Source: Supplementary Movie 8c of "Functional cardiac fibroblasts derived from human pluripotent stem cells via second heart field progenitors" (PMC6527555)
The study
The authors differentiate human pluripotent stem cells into cardiac fibroblasts, compare these with primary human cardiac and dermal fibroblasts, and test how each fibroblast type affects the electrical activity of stem-cell-derived cardiomyocytes grown with it.

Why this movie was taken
It is one of a set comparing fibroblast types at the same mixing ratio. This monolayer is 50% cardiomyocytes (from the human embryonic stem cell line H9-cTnT-GFP) and 50% adult human dermal fibroblasts from a healthy donor's skin biopsy, plated on a Matrigel-coated silicone sheet. It is loaded with FluoVolt, a membrane-potential dye whose fluorescence rises on depolarisation. Single greyscale view from an 80 x 80 pixel CCD camera, 37 °C. The methods give 10 s recordings at 200 frames per second; the file has 501 frames, about 249 distinct, so its real time per frame is uncertain. No clock or scale bar is visible in the frames shown. The text cites this movie with the spontaneous-activity recordings.

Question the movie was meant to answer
What is the timing and spatial pattern of electrical activity across this co-culture?

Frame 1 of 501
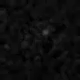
This monolayer mixes two cell types with very different electrical behaviour, and most of it now appears to be at rest, between beats. The cardiomyocytes are the excitable half: stem-cell-derived cardiomyocytes are known to fire spontaneously, with slow diastolic depolarisation triggering sodium and calcium influx, and to pass current to neighbours through gap junctions, so that one early-firing site can pace a connected sheet. The dermal fibroblasts fire no action potentials of their own. At half of the cells plated, they could separate the myocytes, slowing or blocking spread, or, if coupled to them, load them electrically and shift their resting potential. The recording asks whether the mixture still fires as one tissue, from where, and how evenly.

FluoVolt brightens on depolarisation, and here its signal is low almost everywhere, with no wavefront crossing the sheet. One small patch near the centre is brighter, with a fainter one toward one edge. These could be locally depolarised myocytes, perhaps an early-firing site, but a single frame cannot separate that from heavier dye loading, clumped cells or the myocytes' GFP, which emits in a similar range. The surrounding mottling probably reflects uneven cell density or dye rather than voltage, and it does not identify which cells are fibroblasts.

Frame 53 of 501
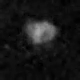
A group of cardiomyocytes near the centre is depolarising, and excitation is spreading from a local focus. FluoVolt first rises in and beside the small central patch noted earlier, then appears in neighbouring cells, mostly on the side toward the fainter edge spot, until a compact region is lit. The central patch was therefore probably an early-firing site, as suspected, perhaps in slow diastolic depolarisation. The edge spot stays much the same, which fits static dye or GFP rather than firing.

Once lit, the activated region widens slowly on every side, roughly doubling its area between frames 31 and 53, while the cells inside keep brightening. Current probably passes between myocytes through gap junctions, while intervening fibroblasts may lengthen the path or draw off depolarising current. A myocyte-rich island bordered by poorly excitable cells could also fill slowly. The rest of the sheet remains at baseline, so whether the wave will break out is still open.

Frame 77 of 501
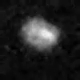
The excitation is still expanding, but slowly, and the cells that fired first stay depolarised while new ones join. FluoVolt signal creeps outward around the whole active region, farthest at the lower border. Gradual spread without a sharp front suggests weak coupling, with each cell charging its neighbours slowly, perhaps through or around fibroblasts. The sustained signal behind the edge fits a long cardiac plateau, in which calcium influx balances potassium efflux.

Inside the region, a pocket that lagged on the side away from the edge spot brightens steeply and becomes the strongest signal, then holds. These are probably late-activated myocytes, densely packed or heavily loaded with dye; because FluoVolt is uncalibrated, brighter need not mean more depolarised, and contraction bunching cells together could contribute. The surrounding sheet remains at baseline.

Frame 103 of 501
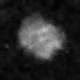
The excitation keeps recruiting cells outward, while the myocytes that were brightest begin to relax from their peak. FluoVolt signal advances farthest at the lower border, where newly activated cells reach nearly the same level as the interior, so they are probably firing in full rather than passively leaking charge. The front is lobed, with a notch that lags on the lower side away from the edge spot and a deeper recess on the lower side toward it. This suggests that current follows uneven paths, perhaps around fibroblast-rich or poorly coupled patches.

The intense pocket fades steadily into its surroundings, so heavy dye loading alone cannot explain its brightness. Its cells may be passing from an early voltage peak to the plateau, although contraction shifting cells could contribute. The upper part also dims, perhaps as repolarisation begins there, while its outermost cells brighten only weakly. The cells that fired first are still fully lit about 70 frames after their upstroke, so their action potential has so far lasted as long as the wave has been spreading. The outlying sheet is still at baseline.

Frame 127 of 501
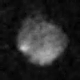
The earlier-activated cells are now repolarising while the last-recruited ones hold their depolarisation, so recovery broadly follows the order of activation. FluoVolt signal falls through the upper part and centre, probably as calcium current declines and potassium efflux takes over, but it stays above baseline, so recovery is incomplete. At the lower border the myocytes brighten to a peak near frame 115 and then ease, while the front fills the notch on the side away from the edge spot: those cells were delayed, not inexcitable. The recess toward the edge spot is only beginning to fill.

A small cluster at the border nearest the edge spot brightens through the interval, most steeply after about frame 109, and ends as the strongest signal. It could be a late-activated, myocyte-rich or dye-rich pocket. However, a broader bright strip narrows into it as the rest fades, so contraction gathering cells together is also plausible. The edge spot shows no change locked to the wave, which still fits static dye or GFP. The outlying sheet stays at baseline, and the wave has not broken out.

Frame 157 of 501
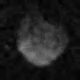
The last cardiomyocytes fire while the rest of the tissue returns toward rest. FluoVolt signal fills the remaining notch between the bright border cluster and the lower lobe by about frame 135, so cells there were reached late, probably through a slow or indirect gap-junction path. Repolarisation then deepens from the upper part and centre toward the lower border, where these last-activated cells stay brightest. Recovery therefore still broadly follows activation order.

The border cluster fades as a strip of myocytes beside it, along the lower edge, brightens. Excitation passing along the edge fits this, although relaxation spreading bunched cells apart could contribute.

With the notch filled, the active region has a smooth, rounded outline and no longer expands. I earlier called its surroundings a resting sheet; they may instead be cell-free or inexcitable, so the wave has probably reached the limit of connected myocytes. The edge spot keeps about the same level, as a static source would.

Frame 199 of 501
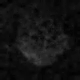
The cardiomyocytes are completing repolarisation together, and no new excitation starts. FluoVolt signal falls throughout the active region, reaching near baseline first in the upper part and centre, while the late-activated strip along the lower border, on the side toward the edge spot, stays brightest to the end. Recovery thus still follows activation order. The border fades roughly in place, as expected if each cell ends its own action potential. Potassium efflux, probably largely through hERG channels, is likely outlasting the declining calcium current.

The decline is gradual, and slows as the signal nears baseline. Stem-cell-derived myocytes typically have little IK1, which could soften this final phase; coupled fibroblasts could also prolong it, but this movie cannot separate the two. The centre's remaining patchiness is close to noise.

Recovered myocytes now look almost like their surroundings, so darkness outside the region cannot show whether cells are absent there or merely electrically quiet.

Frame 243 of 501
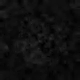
The cardiomyocytes finish repolarising and enter diastole, completing one beat without re-excitation. FluoVolt signal sinks close to baseline throughout the region. The strip beside the edge spot fades by about frame 214, leaving the lowest lobe as the last clearly raised area until about frame 236. Both are late-activated areas, so recovery still roughly follows activation. What remains is patchy and close to noise.

No wave re-enters the early-recovered upper part. Slow, uneven conduction can favour re-entry, but here the long action potentials probably kept the late cells' neighbours refractory until the wave had nowhere left to go.

At this second rest, no central patch stands out as it did at the start, which supports early pacemaker depolarisation there over fixed dye or GFP. The edge spot persists faintly, so at least part of its signal is probably static. The next pacemaker depolarisation is not yet distinguishable.

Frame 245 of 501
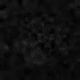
The cardiomyocytes stay in diastole, and no new beat begins in this very short interval. FluoVolt signal shows no rise that builds or spreads from cell to cell, and the small changes in the centre and upper part are no larger than flicker between neighbouring frames. Pacemaker cells may already be depolarising slowly, but any such drift is still below what the dye resolves here.

The lowest lobe keeps a faint arc along its border, so the last-activated myocytes may not have fully repolarised, although fixed dye could look the same. The edge spot also persists unchanged, which again favours a largely static source.

The residual fine mottling is concentrated in roughly the rounded area that fired, while the surroundings are smoother. This weakly supports the idea that the wave stopped where connected, dye-loaded myocytes end, but so close to noise, image processing could produce the same contrast.

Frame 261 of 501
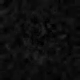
The cardiomyocytes remain in diastole, and the last traces of the previous beat are still draining away. FluoVolt signal slips a little further in the centre, and the faint arc along the lowest lobe's border breaks up. This favours late myocytes finishing repolarisation over fixed dye, although patches of the lobe remain slightly raised.

A small spot appears near the border opposite the edge spot by about frame 253 and persists, while a short streak brightens in the upper centre only near the end. Either could be local early depolarisation, but neither recruits neighbours and both are close to noise, where compression can create such patches. A new pacemaker site therefore cannot be claimed.

The mottling is now less confined to the area that fired, which weakens my earlier use of it to mark where connected myocytes end.

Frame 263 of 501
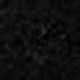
The cardiomyocytes remain in diastole, with no wave spreading from cell to cell, and this interval is too short to show more than a possible beginning of activity. The streak in the upper centre persists and becomes stronger and broader in FluoVolt signal, rising above the range that area has held since about frame 243, while a faint patch beside it in the centre weakens.

Because the streak lies near the centre, where the first beat began, it could mark myocytes drifting toward threshold again, as inward funny current and calcium-handling currents outweigh fading potassium efflux. Coupled fibroblasts, which typically rest at less negative potentials than myocytes, could add depolarising current. The gain is larger than the flicker in quiet parts of the sheet, but it is one small step and no neighbours join, so slight movement as cells relax remains possible. Continued brightening followed by recruitment of neighbours would be needed to call it a pacemaker site.

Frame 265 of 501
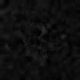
The cardiomyocytes stay in diastole, and no cell group begins a new beat in these few frames. The upper-centre streak keeps its FluoVolt signal but does not brighten further. A faint tail from it toward the centre looks slightly clearer, yet this is within flicker and no neighbours are recruited. The test I set for a pacemaker site, continued brightening and then spread, is therefore not met so far, though slow diastolic depolarisation could be too small to see over so short a time.

The small spot opposite the edge spot also holds steady without spreading, as does the edge spot itself. That fits uneven dye, GFP or residual image noise at least as well as cells held slightly depolarised, for instance by coupled fibroblasts. The lowest lobe remains only patchily raised, so whether its myocytes have fully repolarised is still unresolved.

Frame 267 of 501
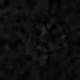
The cardiomyocytes remain in diastole, and no spreading beat emerges in this very short interval. The upper-centre streak keeps about the same FluoVolt level, but its tail toward the centre thins and breaks. The slight gain I noted in that tail was therefore probably flicker, not current spreading to neighbours. A faint short band appears just below the centre by the last frame. It does not connect with the streak and is no stronger than the surrounding residual patches, so it cannot yet be called early depolarisation.

The spot opposite the edge spot dims slightly while the edge spot holds, so the two show no shared voltage change. The lowest lobe stays patchily raised without a clear trend. The streak does stay above its level earlier in this diastole, which is what a funny-current or calcium-driven drift toward threshold, or depolarising load from coupled fibroblasts, would give. A coordinated rise across neighbouring cells is still missing.

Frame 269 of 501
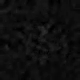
The upper-centre myocytes are probably drifting toward threshold, although no cell group has yet begun a spreading beat. The streak's FluoVolt signal strengthens and broadens over these few frames, to its highest level in this diastole, and a faint link between it and the centre fills in again after breaking up in the last interval. Two successive intervals of gain, in the same place, fit slow diastolic depolarisation of a few myocytes better than flicker, and uneven dye or GFP would not brighten. A link that comes and goes this quickly is still weak evidence of current recruiting neighbours.

The small spot opposite the edge spot spreads into a weak smear and nearly disappears, which argues against both an emerging pacemaker there and a fixed dye deposit. The edge spot stays visible and the lowest lobe remains faintly patchy, so neither adds evidence of new activity. Brightening at the streak is now met, but recruitment is not.

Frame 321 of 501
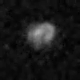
The cardiomyocytes have begun a second beat, with excitation spreading outward from near the first focus. The upper-centre streak strengthens in FluoVolt signal without a break from about frame 269, neighbouring cells join from about frame 286, and they brighten steeply by frame 304. The streak therefore meets my test of brightening followed by recruitment, so it was probably pacemaker myocytes drifting toward threshold, then triggering sodium and calcium influx.

Spread is uneven. An elongated group fires first, then the side toward the edge spot joins by frame 312, while the border away from it advances less. By the last frame the strongest pocket lies on the edge-spot side, in the same place as in the first beat near frame 55, a comparable stage. A pattern that recurs this closely fits fixed features of the tissue, such as myocyte density, coupling or dye loading, more than a route chosen afresh on each beat. The lowest lobe is still at baseline, so it is again late.

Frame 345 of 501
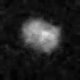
The second beat keeps repeating the first. Excitation still spreads slowly outward, and the strongest FluoVolt signal passes from the edge-spot side to a central pocket on the opposite side by about frame 337, then intensifies. In the first beat the late-brightening pocket also lay on that side. A recurring pocket fits fixed features, such as myocyte density, dye loading or coupling.

A lagging gap between two activated arms fills by about frame 333, so its myocytes were delayed, probably reached by current converging from both sides. The lower border then advances, mostly away from the edge spot.

The upper border on that same side dims and flattens while cells elsewhere are still being recruited. Early repolarisation could explain this, but contraction drawing cells inward, toward the intensifying pocket, is equally plausible. The surroundings again stay dark.

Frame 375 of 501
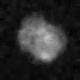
The second beat is entering its late phase: myocytes at the lower border fire as those excited earlier begin to relax. The FluoVolt peak shifts in sequence. The central pocket stretches into a band reaching the lower flank away from the edge spot by about frame 360, then fades as the lowest lobe brightens to a local peak by frame 375. This order fits cells each passing an early voltage peak, although contraction could also shift bright cells.

Activation again reaches the lowest lobe late, which supports a stable, slow coupling path. A recess remains between this lobe and the edge-spot side, resembling the first beat's delayed notch, so some cells have still to fire.

The upper part dims, probably starting repolarisation, yet its border and the flank opposite the edge spot extend outward weakly. The flattening I noted earlier was therefore not simply early repolarisation; late, weak recruitment or cells relaxing outward after contraction could explain the reversal.

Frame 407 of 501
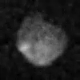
The last myocytes of the second beat are firing while those excited first repolarise, repeating the end of the first beat. As the lowest lobe's FluoVolt peak eases, myocytes at the border nearest the edge spot brighten steeply from about frame 380 and become the strongest signal by frame 391. The recess between them and the lobe fills by about frame 400, roughly 266 frames after its first-beat counterpart. These cells are therefore excitable but consistently late, probably because current reaches them through sparse gap junctions or around fibroblasts.

The bright cluster's recurrence fits a fixed local feature, such as myocyte density or coupling. Its steep rise beside already depolarised cells could be a late upstroke, but contraction gathering cells could add to it.

The upper part and centre dim most, so recovery again broadly follows activation. The active region regains its smooth, rounded outline, and its surroundings stay dark. Stopping at the same limit twice suggests a stable structural boundary rather than chance conduction failure.

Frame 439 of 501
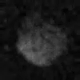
The myocytes are repolarising together as the second beat ends, and its wave has nowhere further to go. The border cluster near the edge spot loses its FluoVolt peak quickly by about frame 418, while a dimmer gap between it and the centre evens out and the adjoining lower-edge strip is briefly prominent. Late cells may be firing in that gap as the cluster drops to its plateau, though bunched cells spreading apart as they relax could look the same.

From about frame 423 the signal falls throughout. The upper part approaches baseline first, while the late-activated lower border on the edge-spot side stays highest. That border dims without retreating, as expected if each cell ends its own action potential, with potassium efflux probably overtaking calcium current. Recovery again follows activation order, and no wave re-enters the upper part, whose cells may still be refractory. The dark patches in the centre by frame 434 are too irregular to identify as fibroblasts.

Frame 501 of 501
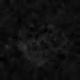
The cardiomyocytes are completing repolarisation and returning to diastole, closing the second beat without re-excitation. FluoVolt signal falls quickly until about frame 450, then more slowly. The upper part and centre darken first, while the late-activated lower border on the edge-spot side lasts longest. Faint patches remain there and in the lowest lobe at the end, so the last cells are not quite at rest. The slowing tail again fits weak late repolarising current, though coupled fibroblasts could contribute.

Activation repeats after about 266 frames almost everywhere in the tissue, as expected if one stable pacemaker site drives a fixed, slow path. Recovery is slightly later, about 271 frames at half height and 270-280 in the tail. In both beats the late cells spend less time depolarised, about 64 frames at half height against 84-92 in the earliest quarter. In intact rat heart, early-activated tissue likewise has the longer action potentials, through electrotonic coupling (PMC3792354). Two beats give only one interval, so regularity cannot be judged, nor the true rate without a reliable clock.

The mixed culture thus fires as one connected region from a local focus, slowly and unevenly. The dermal fibroblasts' part in that slowness cannot be read from this culture alone.

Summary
Cardiomyocytes near the upper centre act as the pacemaker, and neighbouring myocytes relay the excitation, probably through gap junctions. Each FluoVolt rise reports depolarisation. Dermal fibroblasts fire no action potentials of their own, but they could separate or electrically load the myocytes; they cannot be identified here.

The movie shows two complete upstrokes and recoveries, the second still fading at the end. In the first, a small bright patch at frame 1 precedes excitation that has recruited a compact group by frame 53. The wave creeps outward, mostly downward, and fills its last notch at about frame 135. Repolarisation broadly follows activation order, nearing rest by about frame 236. A quiet diastole follows, until a streak near the original focus brightens from about frame 263. Recruitment restarts at about frame 286, the same late recess fills at about frame 400, and the myocytes are close to rest by frame 501. Both waves stop at the same rounded limit, probably the edge of connected or excitable tissue.

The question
The pattern is clear: one upper-central focus (frames 1, 263, 321) drives slow, uneven spread that reaches the lower border and the edge-spot side last (about frame 130; again near 393). Activation maps of the two beats nearly coincide. Recovery broadly follows the same order, and neither re-entry nor a competing focus appears.

Relative timing is also clear. The beats are 266 frames apart. Spread across most of the tissue takes about 80 frames, nearly a third of the cycle and slightly longer than a local action potential at half height (about 70–75 frames). Real rate and conduction velocity need a reliable clock and scale, and two beats cannot establish regularity.

The companion recordings give context. In the all-myocyte sheet (Movie 6), the main region activates within about a tenth of an action potential. With 10% dermal fibroblasts (7c), the ratio of spread to action-potential duration is already about 1.1, as here, but upstrokes take a smaller share of it. With 50% stem-cell-derived or adult cardiac fibroblasts (8a, 8b), activity is fragmented and unsynchronised, whereas this 50% dermal culture still fires as one. Each is a single recording, so fibroblast type is a likely but unproven cause. In rat-based models, myofibroblasts at about 40% halve conduction velocity by loading and depolarising myocytes (PMC5081362).

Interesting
1. The same border cells fire last in both beats (notch filled at about frames 135 and 400), suggesting a fixed, poorly coupled path. They also stay depolarised for a shorter time than the earliest cells (about 64 against 84–92 frames), as electrotonic coupling would produce (PMC3792354). Confidence is high for the delay, moderate for the gradient, low for the cause. Activation maps matched to troponin, vimentin and connexin-43 staining, with a gap-junction blocker, would test it.

2. The brightest signal travels from a central pocket to the lower lobe, then to the edge-spot border (frames 337–396). Cells behind it mostly fade steadily rather than settling on a clear plateau. This could be a voltage peak passing through, or contraction bunching cells. Confidence is high for the sequence, which recurs, and low for its cause. Blebbistatin or ratiometric voltage imaging would separate them.

3. Local signal precedes both beats at nearly the same spot (frame 1, and rising from about frame 263 into the second upstroke). It is probably slow pacemaker depolarisation, perhaps helped by coupled fibroblasts. Confidence is moderate: the rise is above noise and continuous, but only one onset is fully recorded. Averaging many beats, blocking funny current with ivabradine, and microelectrode recording at the focus would test it.

